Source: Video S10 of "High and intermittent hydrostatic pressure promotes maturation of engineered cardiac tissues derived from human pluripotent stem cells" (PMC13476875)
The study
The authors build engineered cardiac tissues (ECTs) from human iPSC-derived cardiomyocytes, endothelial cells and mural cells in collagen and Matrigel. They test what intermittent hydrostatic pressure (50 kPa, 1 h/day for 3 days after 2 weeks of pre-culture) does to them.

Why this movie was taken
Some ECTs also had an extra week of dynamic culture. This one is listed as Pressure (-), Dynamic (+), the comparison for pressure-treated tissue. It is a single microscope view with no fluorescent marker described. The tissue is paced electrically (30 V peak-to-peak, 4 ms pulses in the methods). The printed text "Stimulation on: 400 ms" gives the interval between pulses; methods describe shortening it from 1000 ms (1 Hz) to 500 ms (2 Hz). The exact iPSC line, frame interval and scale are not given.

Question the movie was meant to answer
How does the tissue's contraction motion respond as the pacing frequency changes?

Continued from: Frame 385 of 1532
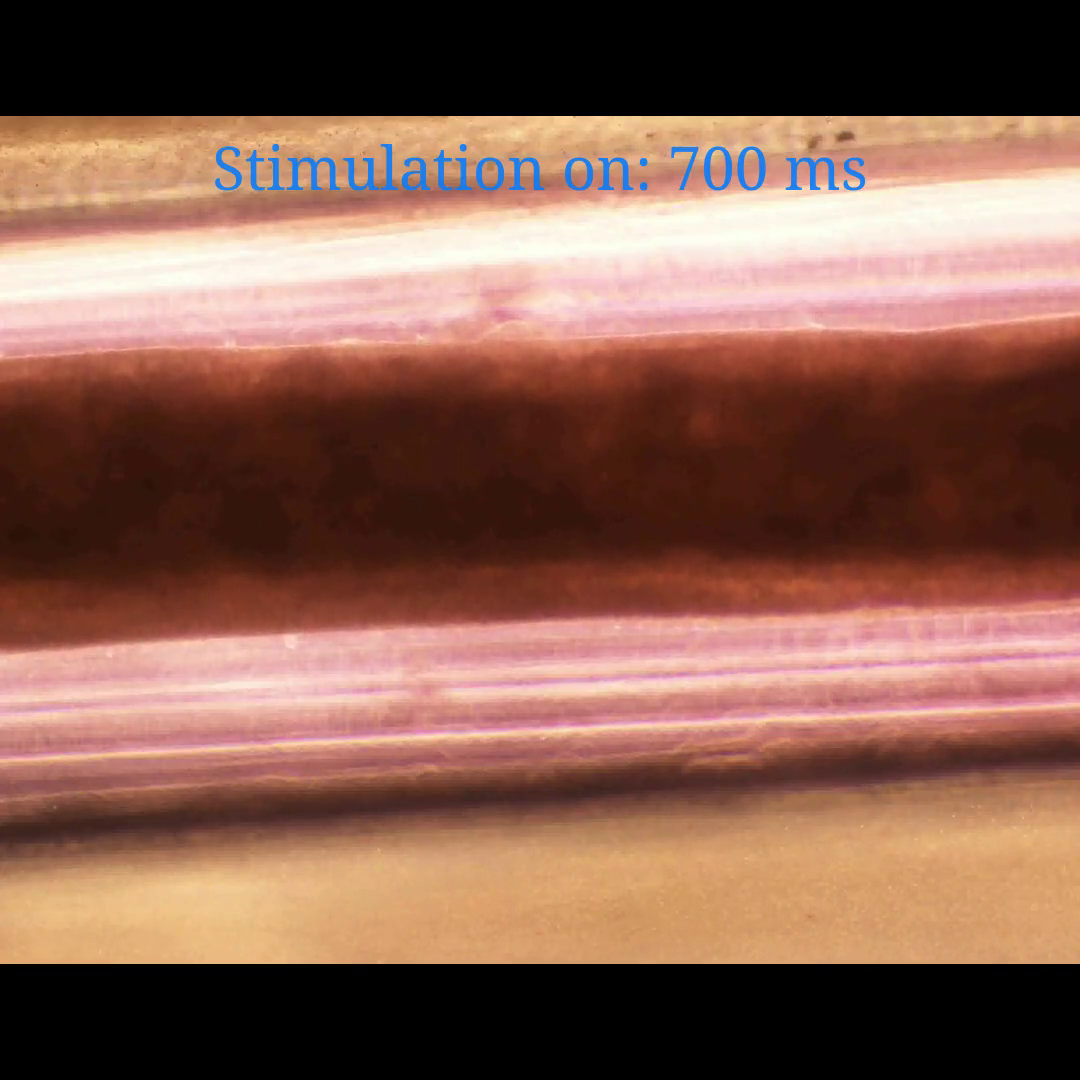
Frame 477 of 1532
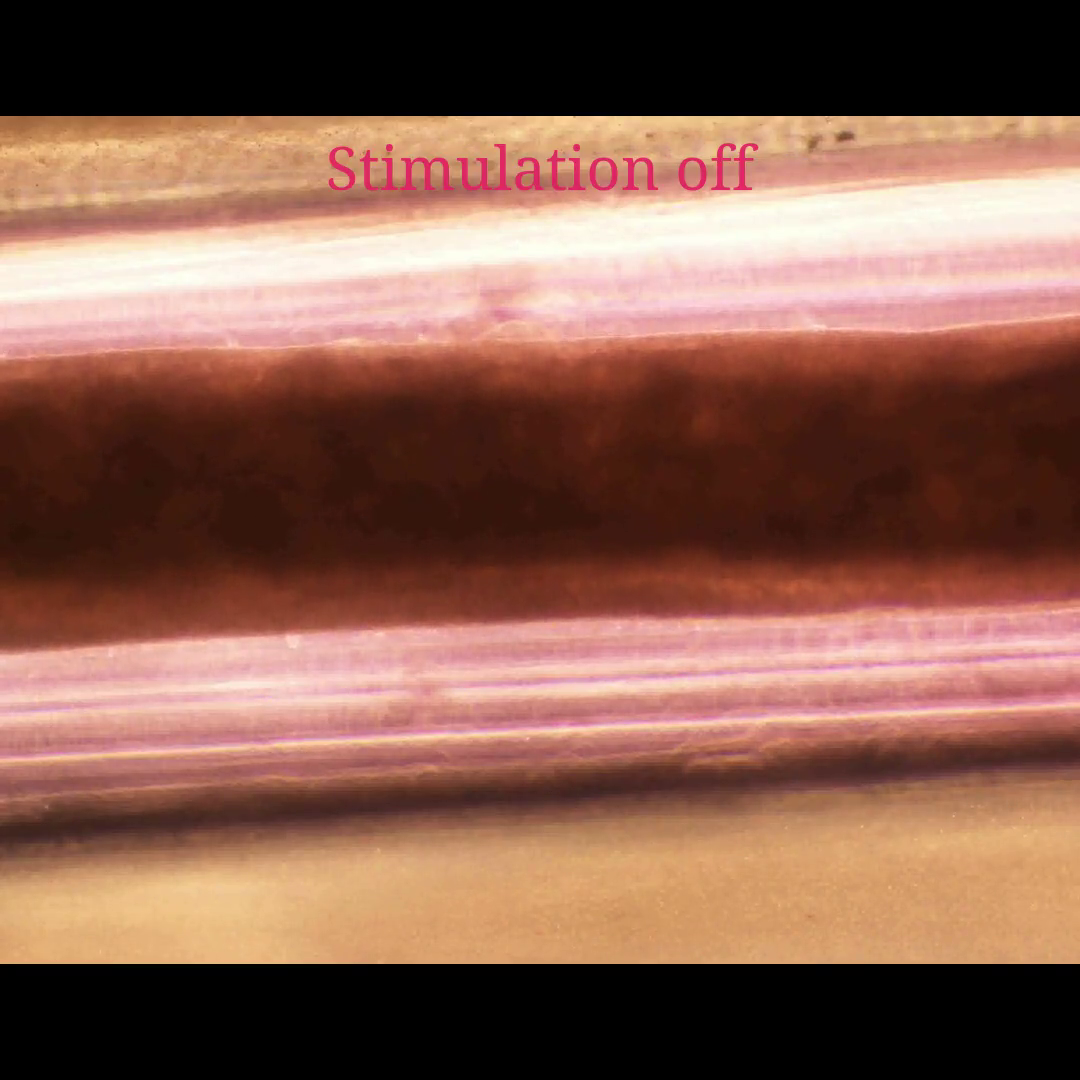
The cable relaxes after the last captured beat, rests, and is now in the steep early phase of a spontaneous beat. It is close to rest by about frame 395, while the 700 ms label still shows, so the pulses had probably already stopped; the label changes to "Stimulation off" near frame 409. Both edges then lie still until about frame 474. The surface particles slide along the cable and the edges follow sideways, the same order and direction as in the spontaneous beats before pacing, while the holder stays fixed.

The full return to the original resting position shows that 700 ms pacing left no lasting tension: cardiomyocytes clear calcium and the matrix recoils once pulses end. From the last paced beat to this one takes about 100 frames, near 3.4 s at 30 frames per second, against about 80 frames before pacing.

Faster pacing can temporarily silence pacemaker-like cells in other cardiac tissue, partly because sodium loading increases outward Na⁺/K⁺-pump current. The slightly longer pause is compatible with mild suppression of this kind, but one interval on each side could equally be ordinary variation.

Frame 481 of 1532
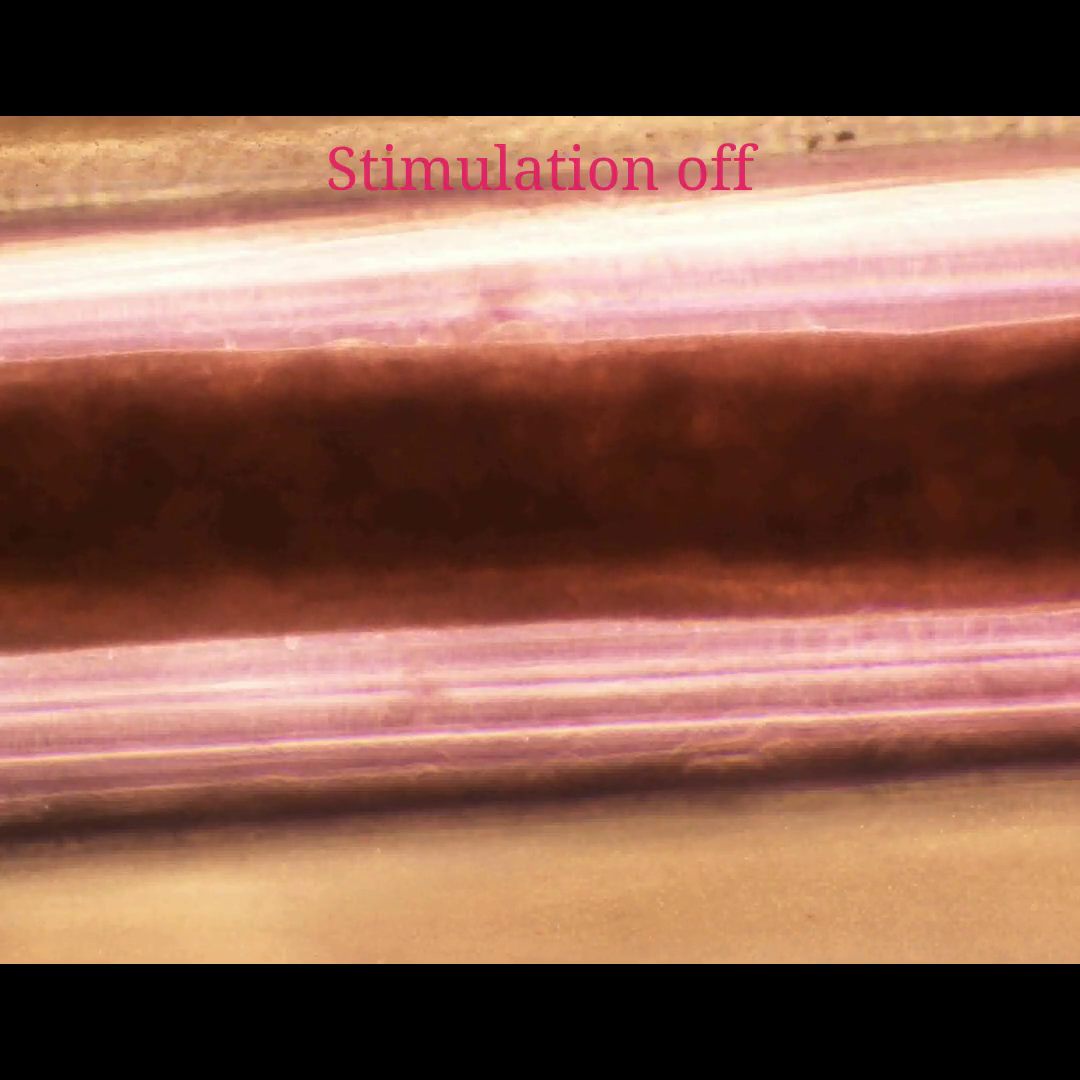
The cable is still contracting in the spontaneous beat and has nearly reached its peak. Both edges and the surface particles swing much farther sideways along the whole visible segment, by more at one end, while the holder stays fixed. The particles have stopped sliding along the cable and some are already moving back, although the sideways swing is still growing.

That order fits a contraction that does not act everywhere at once: muscle on one side pulls the segment lengthwise first, then the rest shortens, balances that pull and draws the curved cable sideways. Uneven stiffness or attachment could produce the same effect. In cardiomyocytes, calcium is near its highest at about this stage and cross-bridges go on building force. Because the label still reads "Stimulation off" and the sequence matches the earlier unpaced beats, intrinsic excitation is the likely trigger.

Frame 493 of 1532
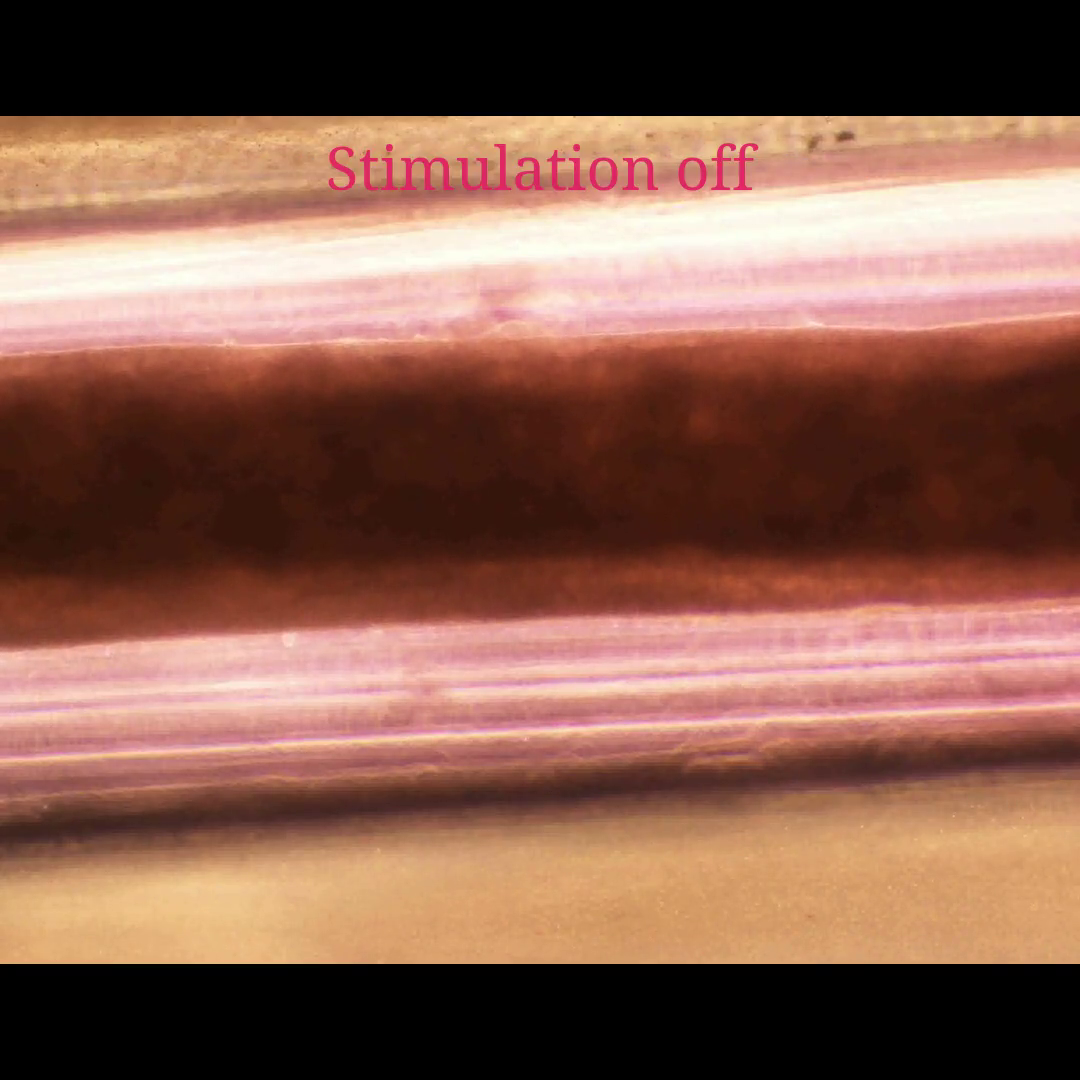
The cable peaks within a few frames and then relaxes from its post-pacing spontaneous beat. Both edges reach their farthest point near frame 484, swing back steeply and slow down by the current frame, where about nine-tenths of the displacement has been lost. One end of the segment travels farther, overall width hardly changes, and "Stimulation off" still shows.

The decelerating return fits falling calcium as SERCA and Na⁺/Ca²⁺ exchange remove it, cross-bridge detachment, and elastic recoil of the matrix and holder. The surface particles have also returned almost to their resting place along the cable, so length is restored as well as sideways position. This beat is larger than the 700 ms paced beats and close in size to the spontaneous ones before pacing, so pacing left no obvious loss of contractile strength after a few seconds of rest.

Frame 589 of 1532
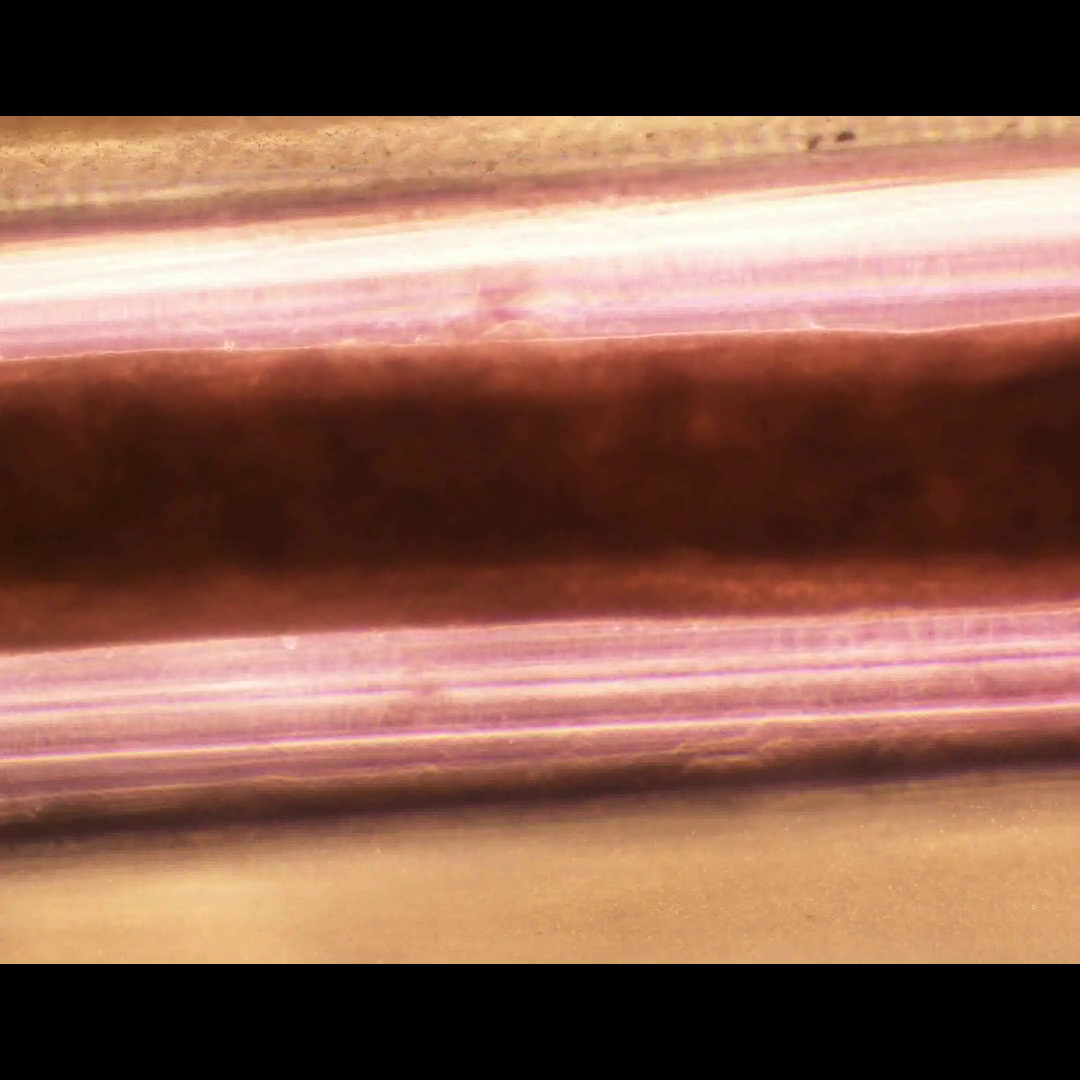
The cable rests, then goes through an unusual double contraction with a sustained hold before it starts the next beat. It lies still at rest until about frame 517. Two strong contractions follow, peaking near frames 529 and 544, only 15 frames or about half a second apart, with relaxation between them cut short. The tissue then stays partly contracted, at roughly two-thirds of peak displacement, for about 20 frames, and lets go slowly until frame 583. As it releases, surface particles slide along the cable farther than in any earlier beat. By the current frame a new contraction is under way. The holder stays fixed throughout.

This is closer to a brief, partly fused contraction than to a normal beat. Calcium could have been kept high by several closely spaced excitations, so that twitches merged. The label reads "Stimulation off" until just before the current frame, but the first 700 ms beats also came before their label, so rapid pulses while the stimulator was being reset are one possibility; spontaneous triggered activity is another, and the movie cannot separate them. The first of the two contractions pulls the segment along the cable in the opposite direction from the earlier spontaneous beats, which suggests that it started from another site.

The hold ends by itself, so it is not a lasting contracture.

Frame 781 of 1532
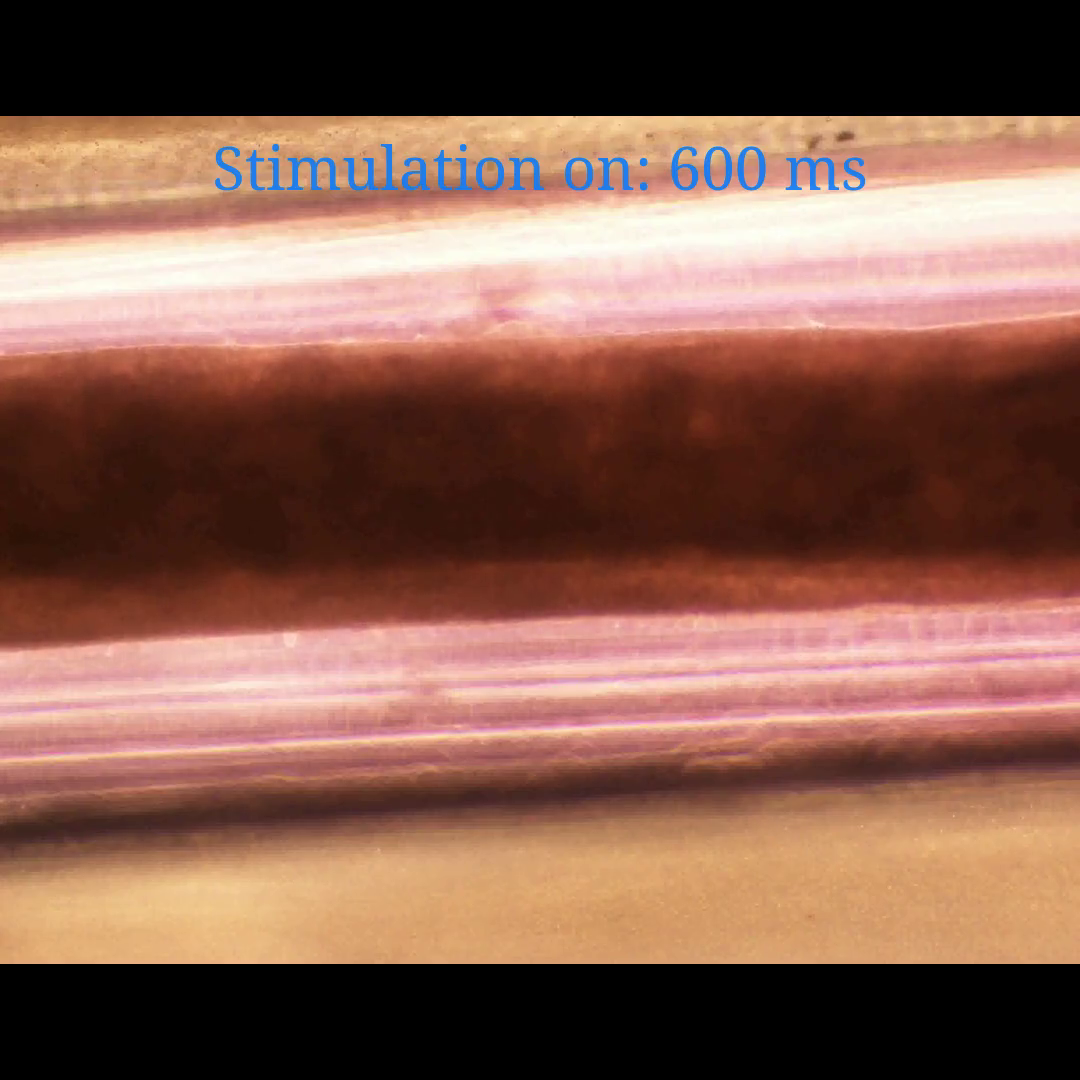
The cable now follows faster pacing, one beat for every 600 ms pulse. Both edges swing out and back every 18 frames, which is 600 ms at 30 frames per second, with no skipped beat in the interval. The rhythm is already running when the label appears at about frame 601. The change from 21 to 18 frames matches the change in pulse interval, which is strong evidence that the pulses, and not an intrinsic rhythm, drive the beats.

Each beat is smaller than at 700 ms, by about an eighth. The loss comes from both directions: peaks are slightly lower, and the cable stops a little short of its former relaxed position before the next pulse arrives. A full unpaced beat takes roughly 20 frames to contract and largely relax, so an 18-frame interval begins to cut relaxation short. SERCA and Na⁺/Ca²⁺ exchange probably have less time to clear calcium and refill the stores. Beat size is roughly steady through the interval, and the holder stays fixed, so this is a new working level and not progressive failure.

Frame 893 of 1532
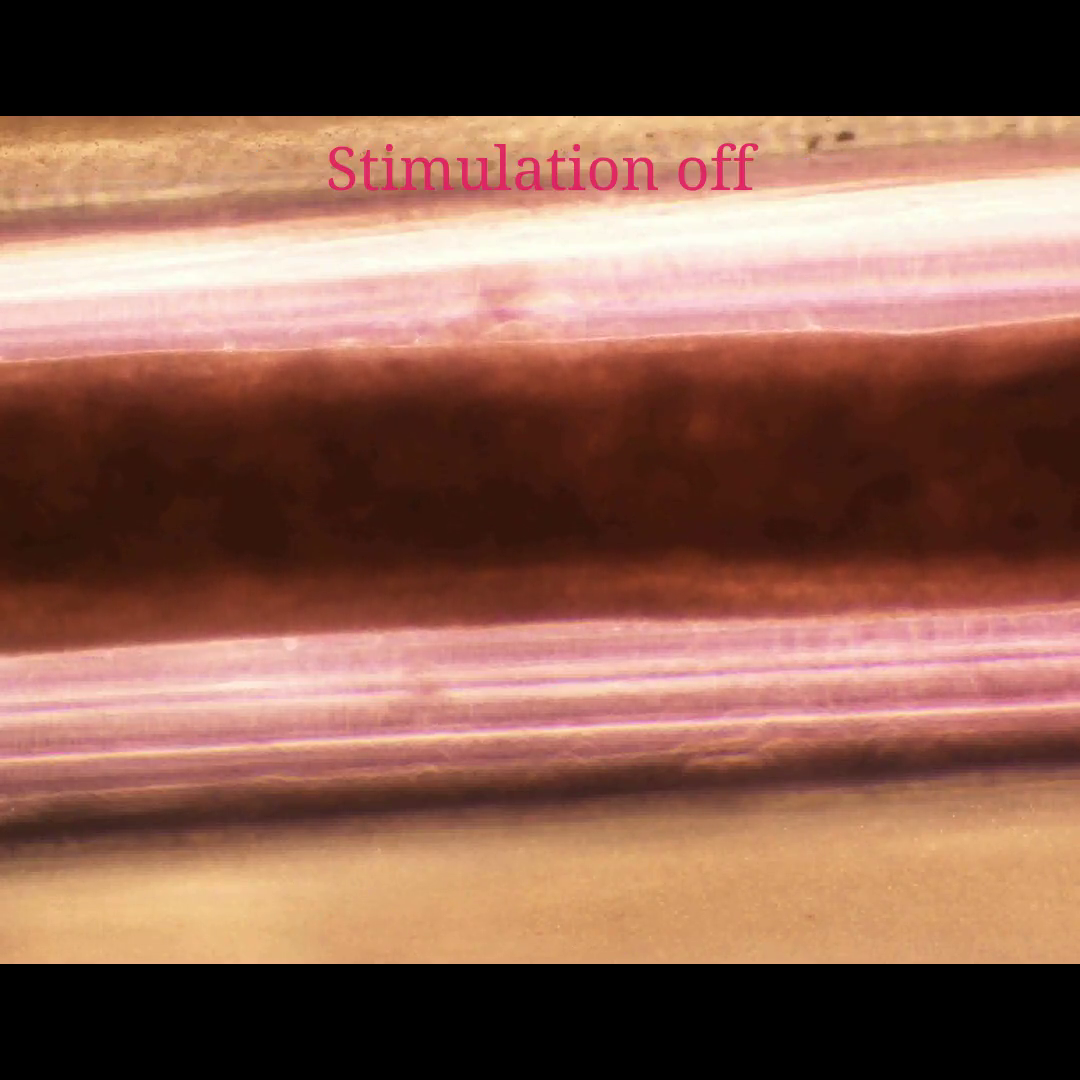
The cable follows 600 ms pacing to the end of the train, rests briefly, and is now at the peak of one large extra beat. Five more contractions come 18 frames apart, the last near frame 862, at much the same size as before. The tissue then relaxes to rest by frame 871 and stays still for about 12 frames, while the pacing label gives way to "Stimulation off" near frame 880. A single contraction then carries both edges farther than any 600 ms beat.

The return to rest within a third of a second of the last paced beat shows that calcium clearance and recoil keep up once pulses stop. The new beat comes 30 frames, about 1 s, after the last paced one. That does not fit the 18-frame pulse spacing, and is much earlier than the usual intrinsic interval. Its larger size fits muscle that has had longer to relax and to refill its calcium stores.

The surface particles first slide along the cable in the opposite direction from the spontaneous beats before pacing, so excitation probably came from a different place. A stray pulse or early firing by another group of cells could both explain it.

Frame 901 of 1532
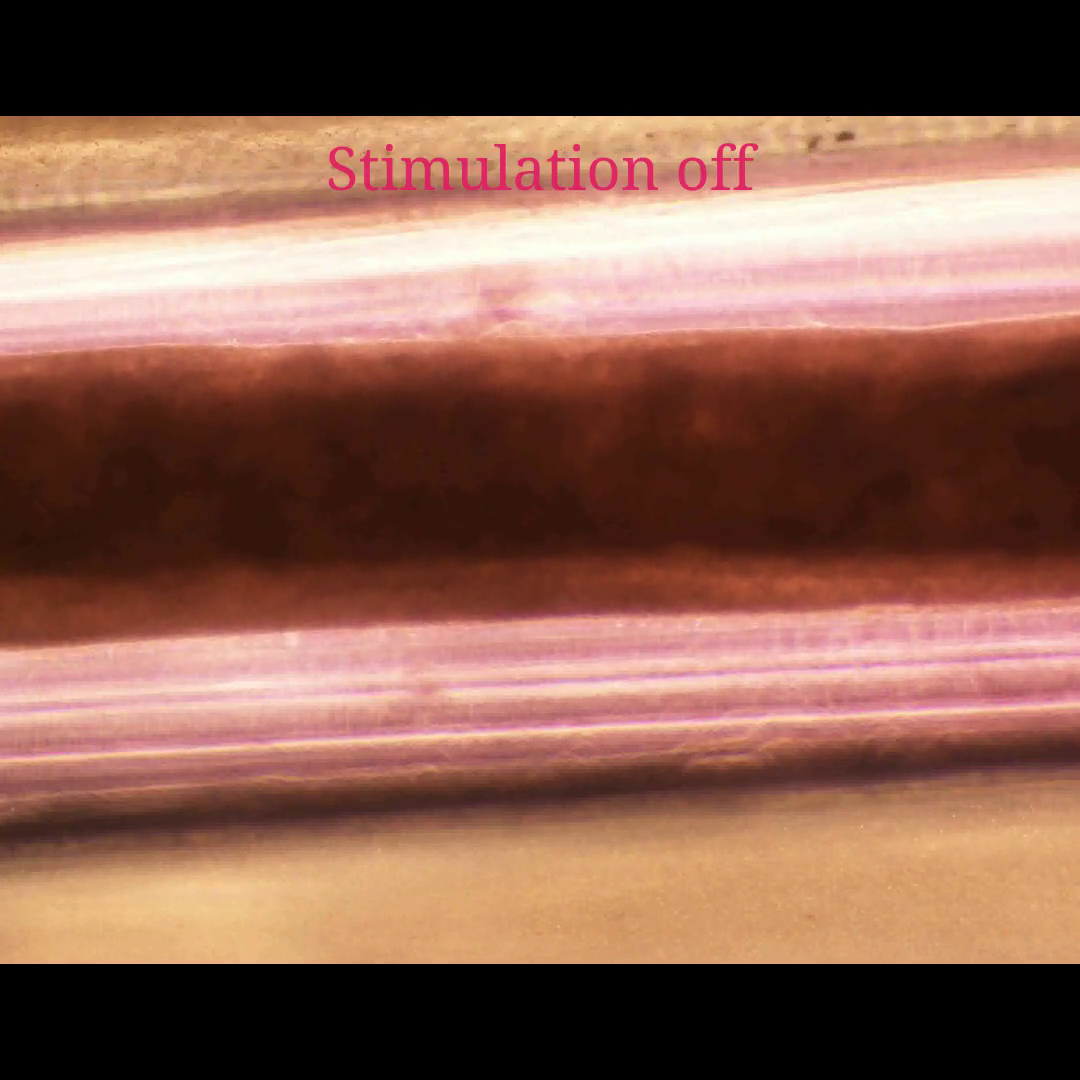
The cable relaxes from the large beat that followed 600 ms pacing. Both edges hold near their peak for a frame or two, then swing back steeply, and by the current frame nearly all the sideways displacement has gone, with "Stimulation off" showing. The holder stays fixed and overall width hardly changes.

As sideways tension falls, the surface particles slide along the cable, and some of that lengthwise shift remains at the current frame. In the earlier spontaneous beats, this same slide came before the sideways peak; here it comes during relaxation. This mirror-image order supports the idea that the two sides of the segment contract and let go in a different sequence in this beat, probably because it began at another site. In cardiomyocytes, SERCA and Na⁺/Ca²⁺ exchange lower calcium and elastic recoil restores length.

Relaxation as fast as before pacing argues against calcium overload or contracture after the 600 ms train.

